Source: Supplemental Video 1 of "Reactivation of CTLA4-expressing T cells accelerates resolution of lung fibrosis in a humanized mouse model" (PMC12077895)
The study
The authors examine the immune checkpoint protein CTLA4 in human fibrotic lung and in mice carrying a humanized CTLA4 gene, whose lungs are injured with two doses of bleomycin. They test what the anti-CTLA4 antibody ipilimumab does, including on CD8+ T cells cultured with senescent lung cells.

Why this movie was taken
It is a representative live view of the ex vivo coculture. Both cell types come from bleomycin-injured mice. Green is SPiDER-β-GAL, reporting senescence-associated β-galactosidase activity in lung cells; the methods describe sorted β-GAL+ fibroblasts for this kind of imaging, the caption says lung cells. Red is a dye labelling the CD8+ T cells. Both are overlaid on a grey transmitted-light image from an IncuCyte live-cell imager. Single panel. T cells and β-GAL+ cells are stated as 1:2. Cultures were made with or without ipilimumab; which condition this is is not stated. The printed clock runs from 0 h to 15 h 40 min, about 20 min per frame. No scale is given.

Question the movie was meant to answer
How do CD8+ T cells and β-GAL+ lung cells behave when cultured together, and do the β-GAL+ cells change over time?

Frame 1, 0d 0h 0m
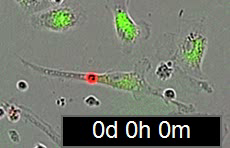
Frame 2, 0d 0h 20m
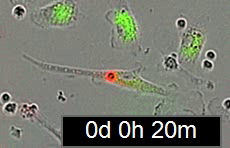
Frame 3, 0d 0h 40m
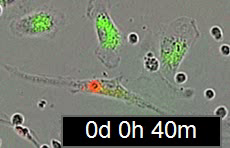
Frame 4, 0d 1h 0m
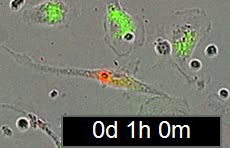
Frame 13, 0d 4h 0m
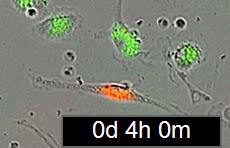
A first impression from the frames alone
The labelled T cell is lost inside or on a senescent lung cell, and its dye fills that cell's β-GAL+ granules (possible reverse outcome: the target consumes the T cell). Seen: the only compact, strongly labelled T cell keeps its outline to about 2 h 20 min, then fades to a small dark core while the granular cytoplasm becomes strongly dye-positive. The spindle cell stays attached for roughly nine more hours. Known: non-professional phagocytes, including fibroblasts, can clear dying cells, and senescent tumour cells can engulf neighbours. Inference: a senescent lung cell may take up the CD8+ T cell meant to remove it, which would be an immune-evasion route different from checkpoint inhibition. Uptake of an already dying T cell, or of leaked dye, is as plausible as engulfment of a live one.

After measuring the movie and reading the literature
One senescent lung cell fills with T-cell dye
In one of five senescent lung cells in view, red T-cell dye spreads over about four hours from a touching round body through the cell's granule-rich region while the body's outline is lost; whether the body was a live or dying T cell, and whether it went inside, cannot be tested in this movie.

What cannot be tested comes first. A single-plane overlay movie cannot show whether the red body went inside the lung cell, whether it was alive, or whether it was eaten or merely gave up its dye. My one attempt, the missing bright halo, failed its control: an unlabelled cell lying on the same lung cell loses its halo too.

What is seen is clear, though it is one event. Of five β-GAL+ cells in view, one, spindle-shaped, fills with red T-cell dye, and it is the one touching the only compact, strongly red body. Away from that body, red rises about fivefold over four hours while green hardly moves; the red-to-green ratio goes from 0.53 to 2.67, against 0.25-0.38 in other cells. The other four never fill. Red is strongest near the body and falls off with distance as it spreads. The outline of the body is lost between 2 h 20 and 2 h 40, and a dark dot remains beside the nucleus.

Several measurements speak against a simple story of digestion. The red within the body's position does not fall, the dark area does not shrink by threshold, and some dye is in the cytoplasm at the first frame, when the body looks intact. Total displayed red triples, which clipping and scaling make uninterpretable.

None of 32 bystander detections is red, so the labelled body is unusual: a dying, over-stained T cell, or patchy labelling (inference). I put uptake of a dying or damaged body at 0.5, transfer without engulfment at 0.35, and engulfment of a live T cell at 0.08. The nearest known work shows senescent fibroblasts ingesting dead but not living cells, and skin fibroblasts ingesting blood leukocytes, more so when these die. What remains new is only the pairing and the live view.

The paper outlines this same cell in Figure 7F and calls it T-cell killing; dye uptake is not mentioned. Figures 4 and 6 do not show the assay. All five green cells round up; the dyed one is last, at about 13 h, an hour after the next. That neither ties the dye to death nor shows protection.

The practical point holds for this cell only: after about 3 h its red is dye spread through the cell, not a visible T cell engaging it, although the figure uses it as the example of killing. Confocal stacks, a viability dye and dye-conditioned medium would decide.

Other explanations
1. Dye or membrane transfer without engulfment (contact transfer, trogocytosis, vesicles, leak) from a body lying on the surface, then hidden by bright cytoplasm: about 0.35. For: cytoplasmic red at frame 1 with the body intact, body red not falling, gradient from the contact. Against: the outline disappears within one or two frames. Free dye in the medium alone is unlikely, because 4 of 5 green cells stay unstained.
2. Live CD8+ T cell engulfed or invading: about 0.08. For: the body comes to lie beside the nucleus. Against: no vacuole or motility resolved; living cells were not taken up in the senescent-fibroblast assay.
3. Dye spread as a by-product of T-cell killing of this cell: about 0.05. Against: all 5 green cells round up, and the dyed one is last (about 13 h; the upper middle cell at 12 h, the other three by about 9 h). The timing gives no link between dye and death.
4. Optical or display artefact: below 0.03. Green is steady and neighbours do not change.

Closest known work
Nearest: PMC7648987 (opened): senescent human fibroblasts phagocytose necrotic cells (0.95%, like viable fibroblasts) and living cells were not taken up. Same: senescent fibroblast as eater. Differs: heat-damaged non-immune prey, drug-induced senescence, fixed images.
PMC8325834 (opened): skin fibroblasts (1.4%) and BEAS-2B lung epithelium (8.1%) engulf heated dye-labelled PBMC; rate rises with PBMC death. Differs: not senescent, not sorted CD8+.
PMC9632905 (opened): live imaging of senescent tumour cells engulfing neighbours.
PMC7057271 (opened): hepatocytes engulf live CD4+ but not CD8+ T cells; cites suicidal emperipolesis of autoreactive CD8+ T cells.
PMC8866565 (opened): IPF fibroblast supernatants induce T-cell apoptosis; no engulfment in passages read.
PMC11967428 (abstract only): tumour cells gain T-cell proteins by trogocytosis; supports rival 1.
Left as new: only the setting, one live example with a primary senescent mouse lung cell and a dye-labelled CD8+ T-cell-like body. No paper on that pairing was found.

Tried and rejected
Halo test for inside versus on top: labelled body 148-183, bystanders 195-248, but an unlabelled cell lying on the spindle cell also read 146-165 in frames 11-15; it failed its control. Core shrinkage by thresholded dark area: came out against (78 to 272 px, merging). Body losing dye: came out against. Dye budget: invalid because of clipping and scaling. Bleed-through or gain: rejected. Granule colocalisation: below chroma resolution. Late dark spot as remnant: more likely a second cell. Second uptake in the upper middle cell: too weak to count. Dye linked to death or survival: no link supported.

